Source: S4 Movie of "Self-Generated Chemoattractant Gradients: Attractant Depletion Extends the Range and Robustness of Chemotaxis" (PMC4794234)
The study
The authors combine agent-based simulations with experiments on Dictyostelium discoideum (AX3) to ask how cells that can break down an attractant move in response to it. In the under-agarose assay, cells are placed in a well cut into an agarose sheet that contains folate, an attractant for growing cells, at a uniform starting concentration.

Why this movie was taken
It is a processed version of an under-agarose recording, made to show each cell's direction of movement. It accompanies a figure using 10 µM folate, so this is probably the same condition, though the caption does not say so. Transmitted-light images at 10x, apparently several fields joined; the well appears to be at the left edge. Circles are drawn on tracked cells. In the matching figure, green means moving away from the well (x velocity above 1 µm/min), red towards it, blue no substantial movement either way; larger circles mean faster movement. No clock or scale bar is visible; frame interval not stated.

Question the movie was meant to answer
In which direction, and how fast, do individual cells move, and does this depend on their position relative to the well?

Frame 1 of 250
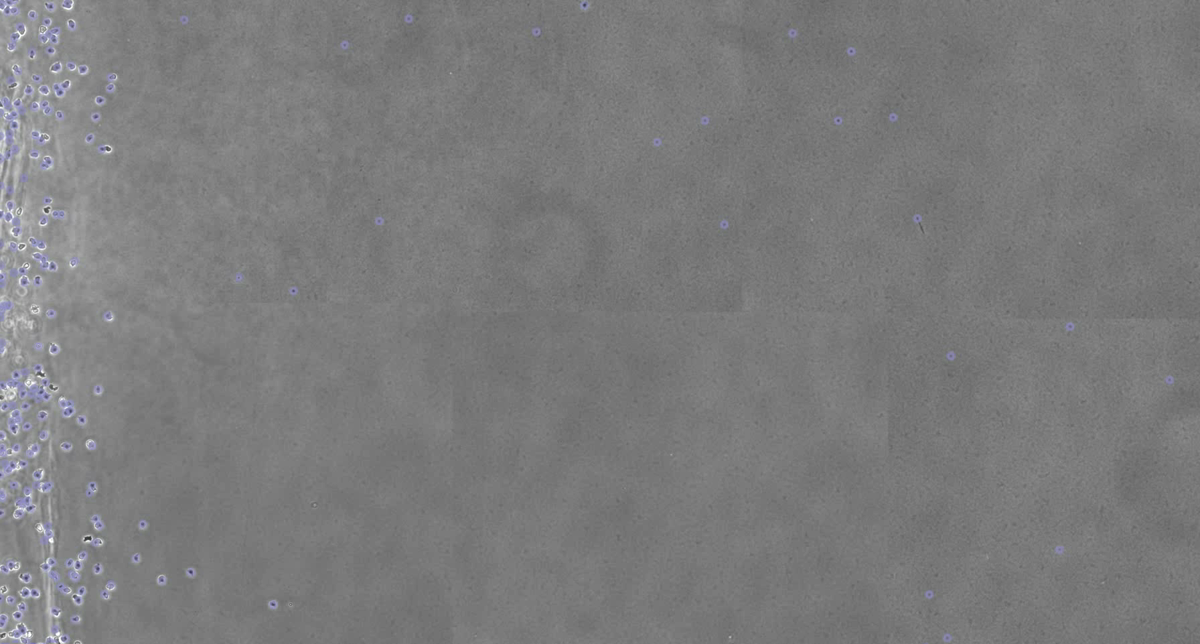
Growing *Dictyostelium* amoebae crawl with actin-driven pseudopods, here squeezed between the agarose and the surface beneath it. In other work, these cells detect folate, a cue released by their bacterial prey, through the G-protein-coupled receptor fAR1, and bias their pseudopods toward the side where more receptors are occupied. They also make folate deaminase, both secreted and on the cell surface, which converts folate to a product that attracts them poorly. Because folate starts out uniform, the agarose gives the cells no direction at first. A dense population that degrades folate faster than diffusion replaces it should create its own gradient, rising away from the well. The experiment tests whether outward movement depends on where a cell sits relative to that depleted zone.

At this moment the population is still massed at the well edge, with only a few cells a short way under the agarose and almost none beyond. Many cells are compact and roundish, without an obvious shared polarity. All visible markers indicate no substantial movement, but a first frame may simply have no earlier position from which to calculate velocity. The small, scattered tracked objects far from the well may be isolated cells or debris; their later motion should help decide. Folate itself is not imaged, so any gradient must be inferred from cell behaviour.

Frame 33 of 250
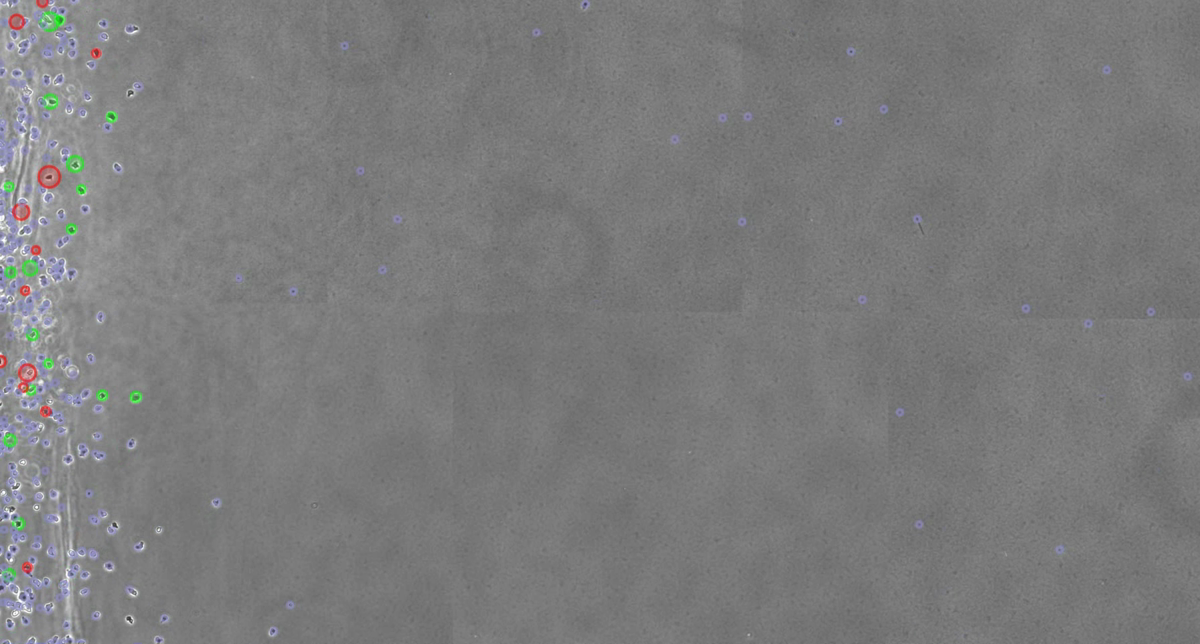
The amoebae are now motile, but not yet moving as a coordinated outward wave. Within the crowded well margin, cells marked as moving outward and inward lie close together, and many still show little net movement along this axis. That fits near-random pseudopod steering, or a folate gradient still too shallow or local to bias most cells. Outward markers do outnumber inward ones at the sparse outer fringe, where self-made depletion would first give a usable slope, but they are few and flicker on and off.

The leading cells lie only slightly farther out, and much of that is drift of the whole sample, which carries the well edge outward by about 1.5% of the imaged width; unless corrected, it would also slightly favour outward markers. The most advanced trackable cell, beyond the crowd, travels along the edge and, once this drift is allowed for, somewhat back toward the well, as expected if it senses little outward gradient. The distant objects either drift with the agarose or stay exactly still, so they are probably debris or marks on the optics, not motile cells.

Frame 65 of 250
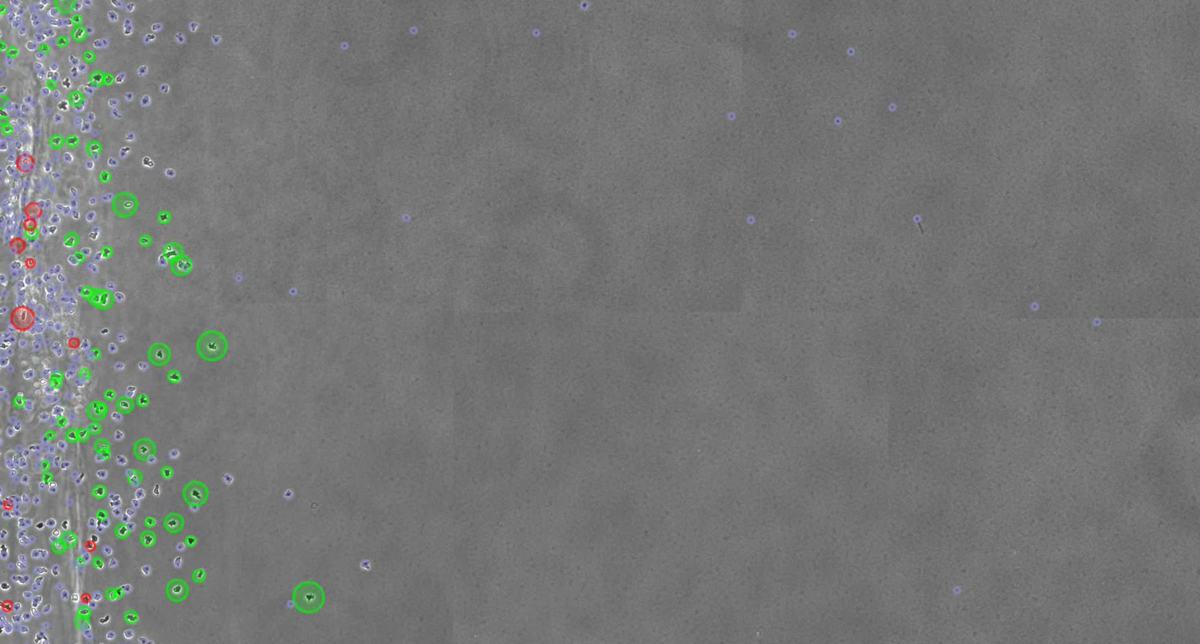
The population has shifted from mixed wandering to biased outward migration. Outward-moving amoebae now greatly outnumber inward-moving ones, after increasing from about the middle of the interval. The fastest are concentrated in the outer fringe, while inward movers lie mostly in the crowd behind. This fits a self-made folate slope now steep enough to bias pseudopods: cells in the crowd would sit in folate that is depleted and nearly flat, and fringe cells where it rises outward.

Unbiased spreading or crowding could also thin the front, but should leave more inward movers among the well-separated fringe cells. Sample drift, again outward, is too small to explain the fastest ones.

Many fringe cells still make little outward progress, so the bias is not uniform. The forerunners beyond the fringe also disagree. The most advanced gains ground, then pauses and is briefly marked as moving inward, while a cell close behind it runs outward over the last several frames with one of the largest outward markers of all. The first may have outrun the gradient into still-uniform folate, but its neighbour shows that position alone does not decide this.

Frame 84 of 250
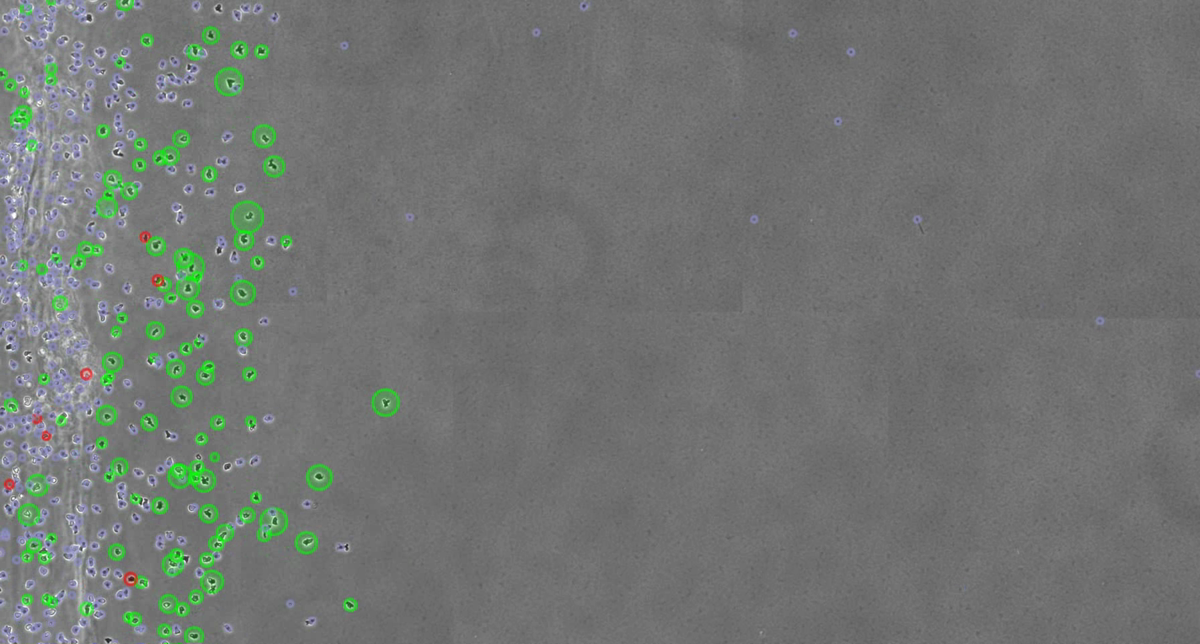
The outward bias has become sustained migration: amoebae are leaving the crowd in a broad band along the whole well margin, its front advancing steadily and far beyond the slight drift. Outward markers fill the band, while inward ones stay scarce and most crowded cells make little net progress. A self-made gradient explains this well: as migrating cells break down folate, the depleted zone probably widens, and its rising outer slope moves with them. Cells left near the well would sit in nearly flat, depleted folate.

The forerunners qualify this picture. A fast fringe cell from the previous note runs into the lead, advancing well over once as fast as the front itself, while another, formerly ahead of the front, barely progresses and is overtaken. The stalled cell might lie beyond the useful slope, yet the new leader is still farther out, so individual responsiveness or local folate probably matters too. For most of this run the leader has a no-movement marker or none at all although it keeps advancing, so the tracking had evidently lost it; a missing outward marker is weak evidence that a cell has stopped.

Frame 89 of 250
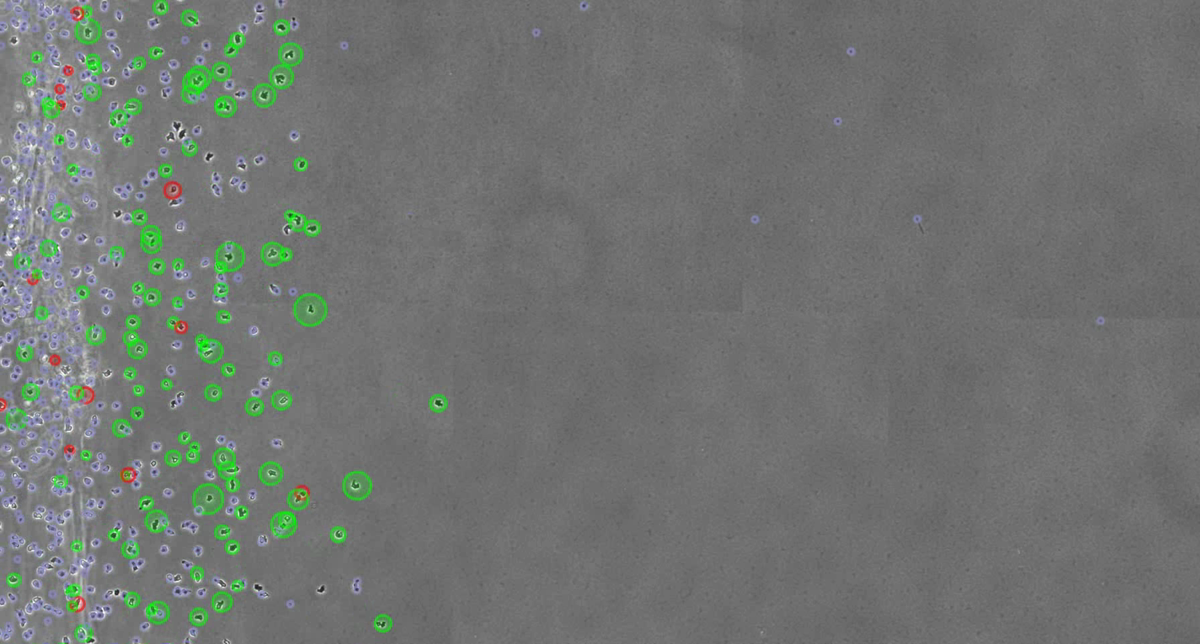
The leading amoebae keep running outward while the crowd behind moves with no shared direction, as a self-made folate gradient predicts. Fringe cells gain clear ground while the well edge hardly shifts, so sample drift does not explain it. One cell at the outer edge of the band, at first marked as not moving substantially, goes on a sustained run and now carries one of the largest outward markers. Inward movers fluctuate but are somewhat commoner, mostly in or near the crowd, as expected if folate there is depleted and nearly flat.

The lone leader advances almost straight outward, faster than most of the front, and widens its lead. One cell could hardly deplete enough folate to steer itself strongly, so it is probably reading the outer tail of the group's depleted zone, or is simply very persistent. Its marker shrinks although its advance does not slow, so marker size is a rough guide to momentary speed. Two nearby fringe cells travel mainly along the edge, so position alone does not set direction.

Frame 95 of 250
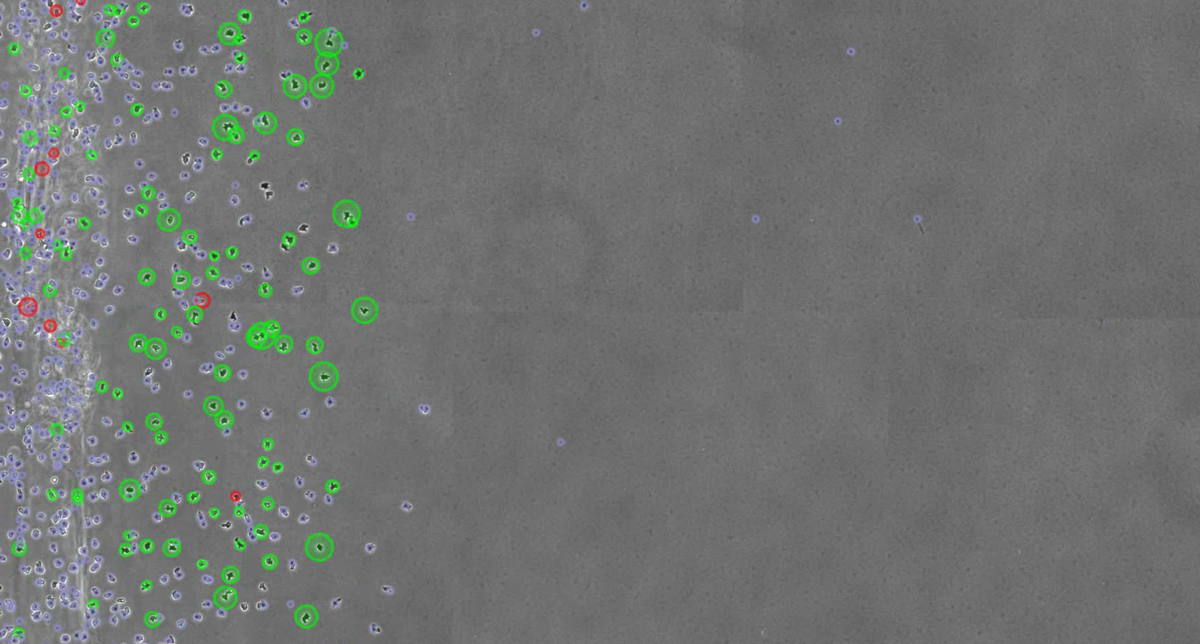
The main front keeps advancing steadily while its furthest forerunner loses direction, so the outermost amoebae and the band are drawing together. Fringe cells gain ground while the fixed specks stay put; one near mid-margin runs almost straight outward throughout. The lone leader instead goes outward briefly, then turns and crawls back toward the well, ending slightly behind where it began. This corrects my last note: its lead did not keep widening, and strong persistence explains it less well.

The leader has probably outrun the group's depleted zone into nearly uniform folate, where its pseudopods have little bias, until the advancing gradient reaches it. Two other forerunners fit loosely: one advances well, then slows, and one ends almost level with its start. Chance turning could produce any single case. The leader's retreat carries a no-movement marker, perhaps because velocity is averaged over several frames.

Inward-marked cells remain few and lie mostly in the crowd, so the earlier contrast with the front holds.

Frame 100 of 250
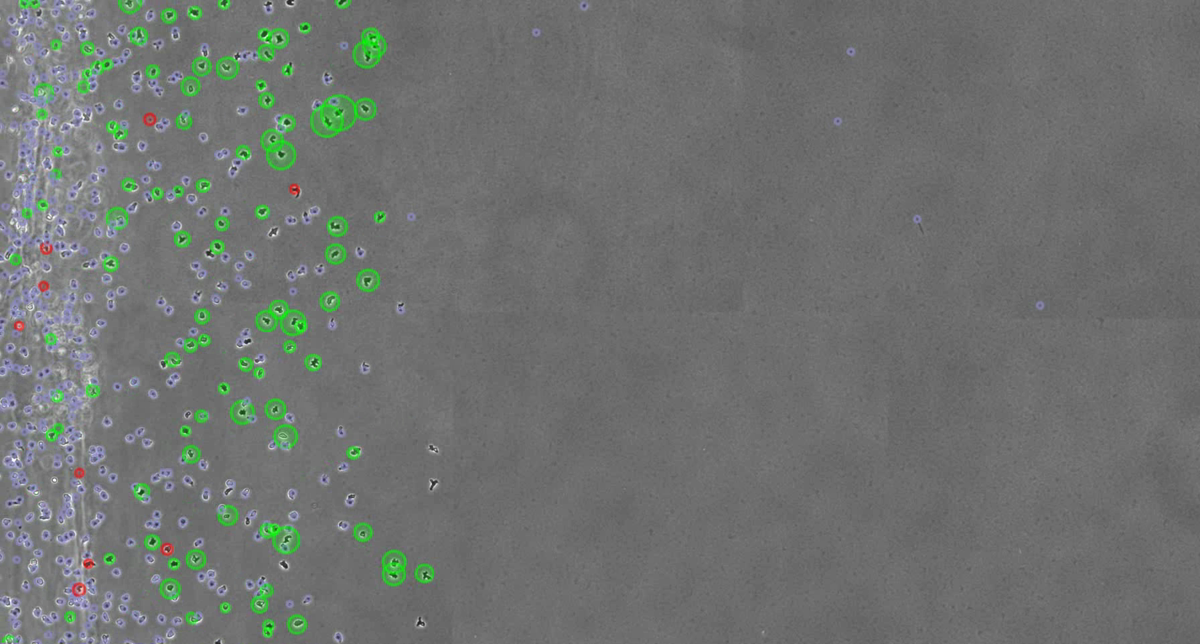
The front amoebae keep migrating outward and close on the stalled forerunners, consistent with a self-made folate slope advancing with the band. Several leading cells near both ends of the imaged margin make clear gains while the fixed specks hold still, and one is now almost level with the leader.

That leader slips back slightly, crawls along the edge, then turns outward and regains a little ground. Such re-orientation is what the arriving slope should cause, though a chance turn cannot be excluded. Its neighbour is a counterexample: it first advances well, then bends along the edge and stops gaining, as if steering were weak this far out.

Inward-marked cells remain few and mostly sit in or near the crowd. One inside the band carries an inward marker almost throughout, yet it ends close to where it began, so it looks more like a poorly polarised cell wavering than a true reversal.

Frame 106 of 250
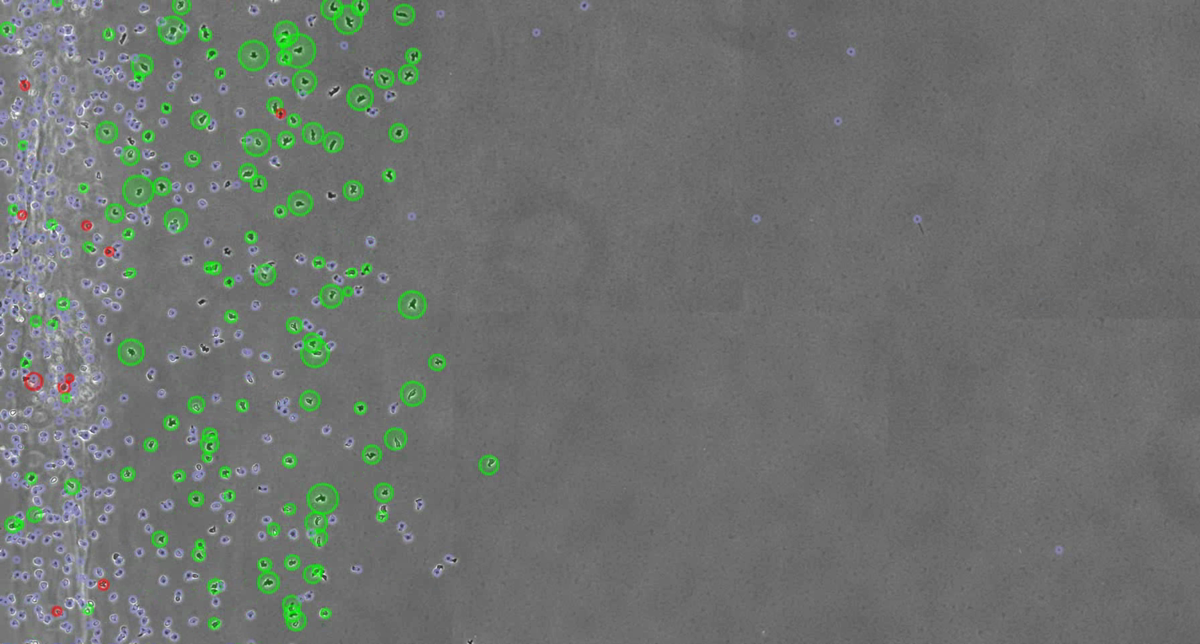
The front keeps migrating outward, and a forerunner that had hesitated now runs with it, as expected if the advancing folate slope has reached the stalled cells. One of the two leading forerunners moves outward almost without pause, takes a clear lead and gains an outward marker near the end. A renewed chance run would look the same. Two leading cells near one end of the margin gain steadily while the distant specks stay fixed. Another front cell also advances but drifts almost as far along the edge, so steering remains imperfect.

My earlier picture of flat, depleted folate behind the front now looks too simple: two amoebae just outside the crowd make straight outward runs at least as fast as the leading cells, among neighbours making little progress. Probably a residual slope persists across the band and some cells read it better, though brief chance persistence could also explain them. Inward markers remain few and mostly in or near the crowd.

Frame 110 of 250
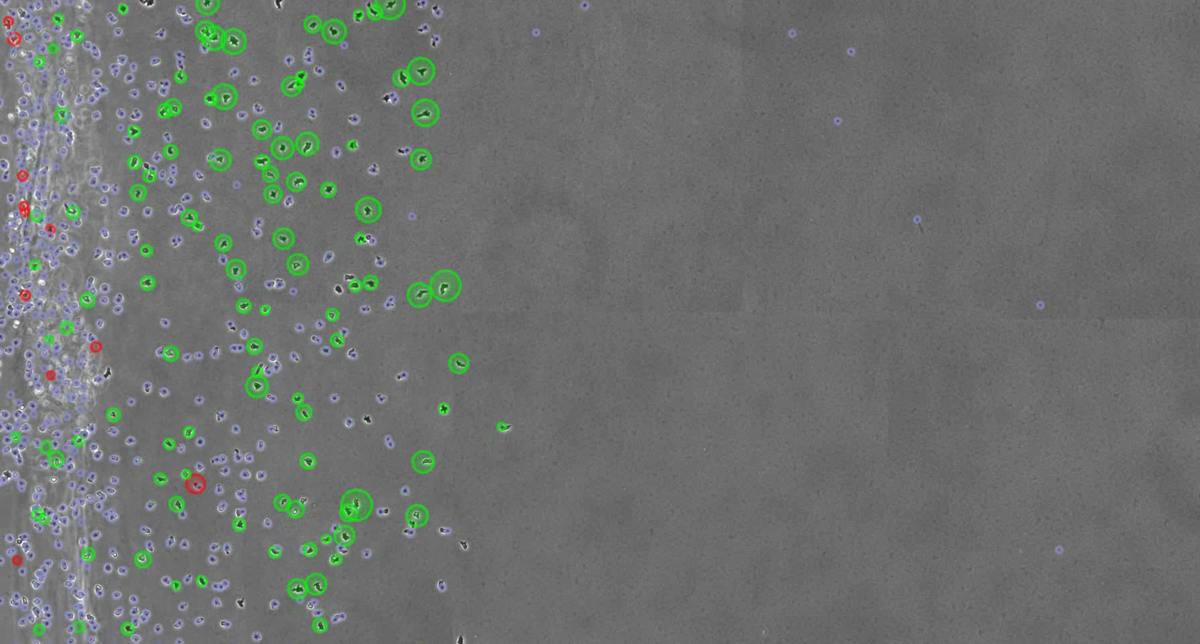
The outward migration continues, and persistent steering within the band strengthens the case that its cells still read some folate slope. One amoeba just outside the crowd keeps crawling outward, gaining at least as much ground as the front cells. Another, midway through the band, runs almost straight outward with one of the largest markers throughout. Strong intrinsic persistence could still explain either run.

Several front cells advance steadily past fixed specks, but the leader bends early and then travels mainly along the edge, gaining little more outward ground. My suggestion that the arriving slope had captured it now looks premature; a chance run followed by weak steering fits as well. At the front, one marked cell becomes two neighbours that both advance, by division or by separation of overlapping cells.

Inward movers remain mostly in the crowd, although one band cell makes a brief, real inward step, so the bias is statistical rather than absolute.

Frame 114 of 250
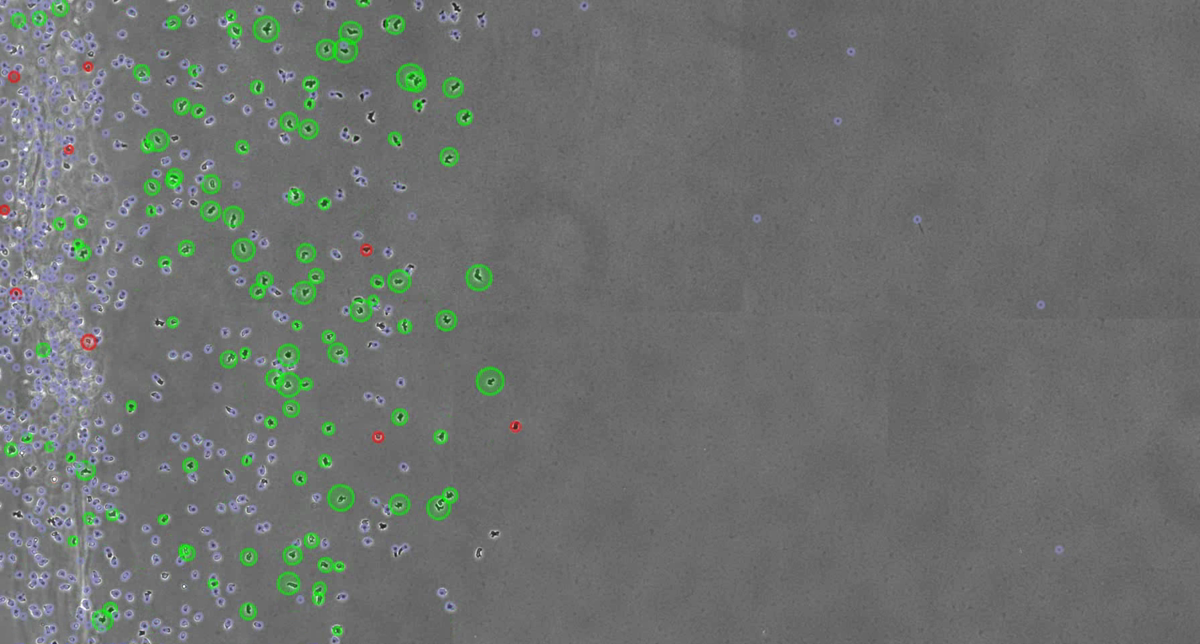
The front amoebae keep migrating outward and close about half the gap to the leading forerunner, again as expected if a self-made folate slope advances with the band. Two cells near mid-margin gain ground at every step, mostly straight outward, while distant specks stay fixed. The leader instead gains a little, slips back and ends with an inward marker, so its steering still looks weak; chance turning would explain that equally well.

A forerunner pair farther along the margin comes close together, then separates. Both end well ahead of where they began yet stay marked as not moving substantially, perhaps because tracking fails when cells touch, so the markers probably undercount outward movers.

The inward-marked band cell from my last note made more than a brief step: it crawls toward the well over most of this interval before losing its marker. A weak local slope or strong persistence could allow this. Near the front, another inward-marked cell barely shifts and may only be wavering.

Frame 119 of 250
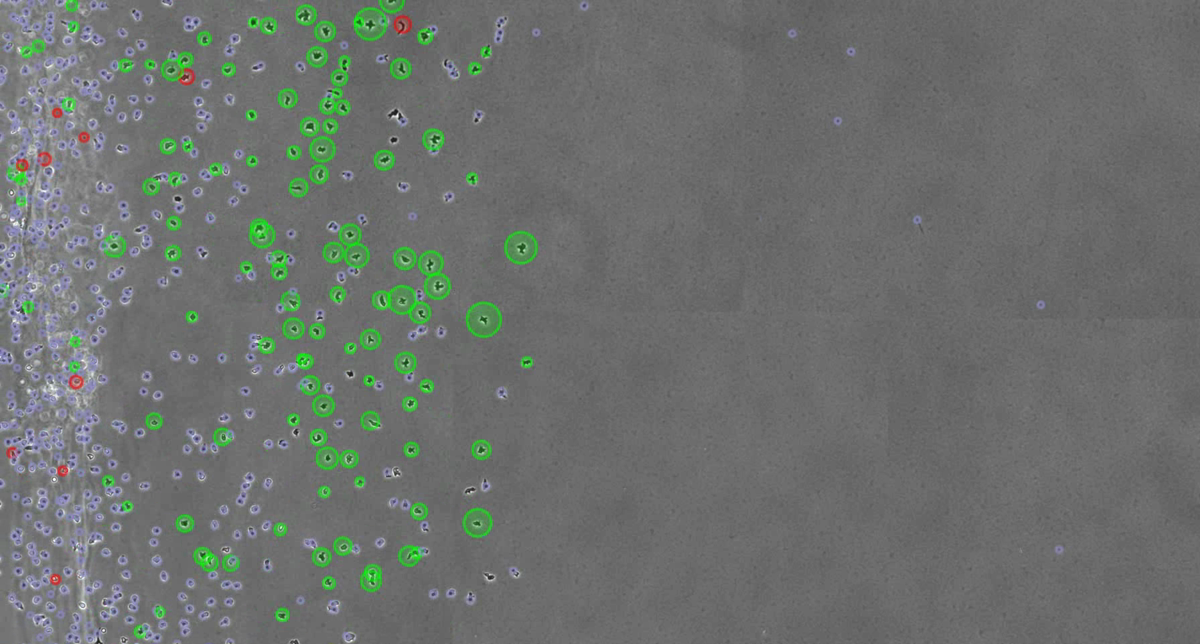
The front has caught the wandering forerunner, as expected if the amoebae steer best within the slope their group makes and poorly ahead of it. Several front cells run outward together without reversal while distant specks stay fixed, but the former leader slips back overall and now lies behind two of them. One of those overtakers advances quickly, then stalls and turns along the edge once it is farthest out, as though it too has outrun useful guidance. There, undegraded folate is probably both nearly uniform and, if this is 10 µM, high enough to occupy most receptors. The other overtaker is still running fast, so distance alone does not decide this.

A clear exception appears at one end of the margin: an inward-marked cell, apparently one continuous track, travels back from the front about as fast as its neighbours advance. Strong persistence after a wrong turn is possible, or a local folate distortion. Other inward markers remain mostly in the crowd.

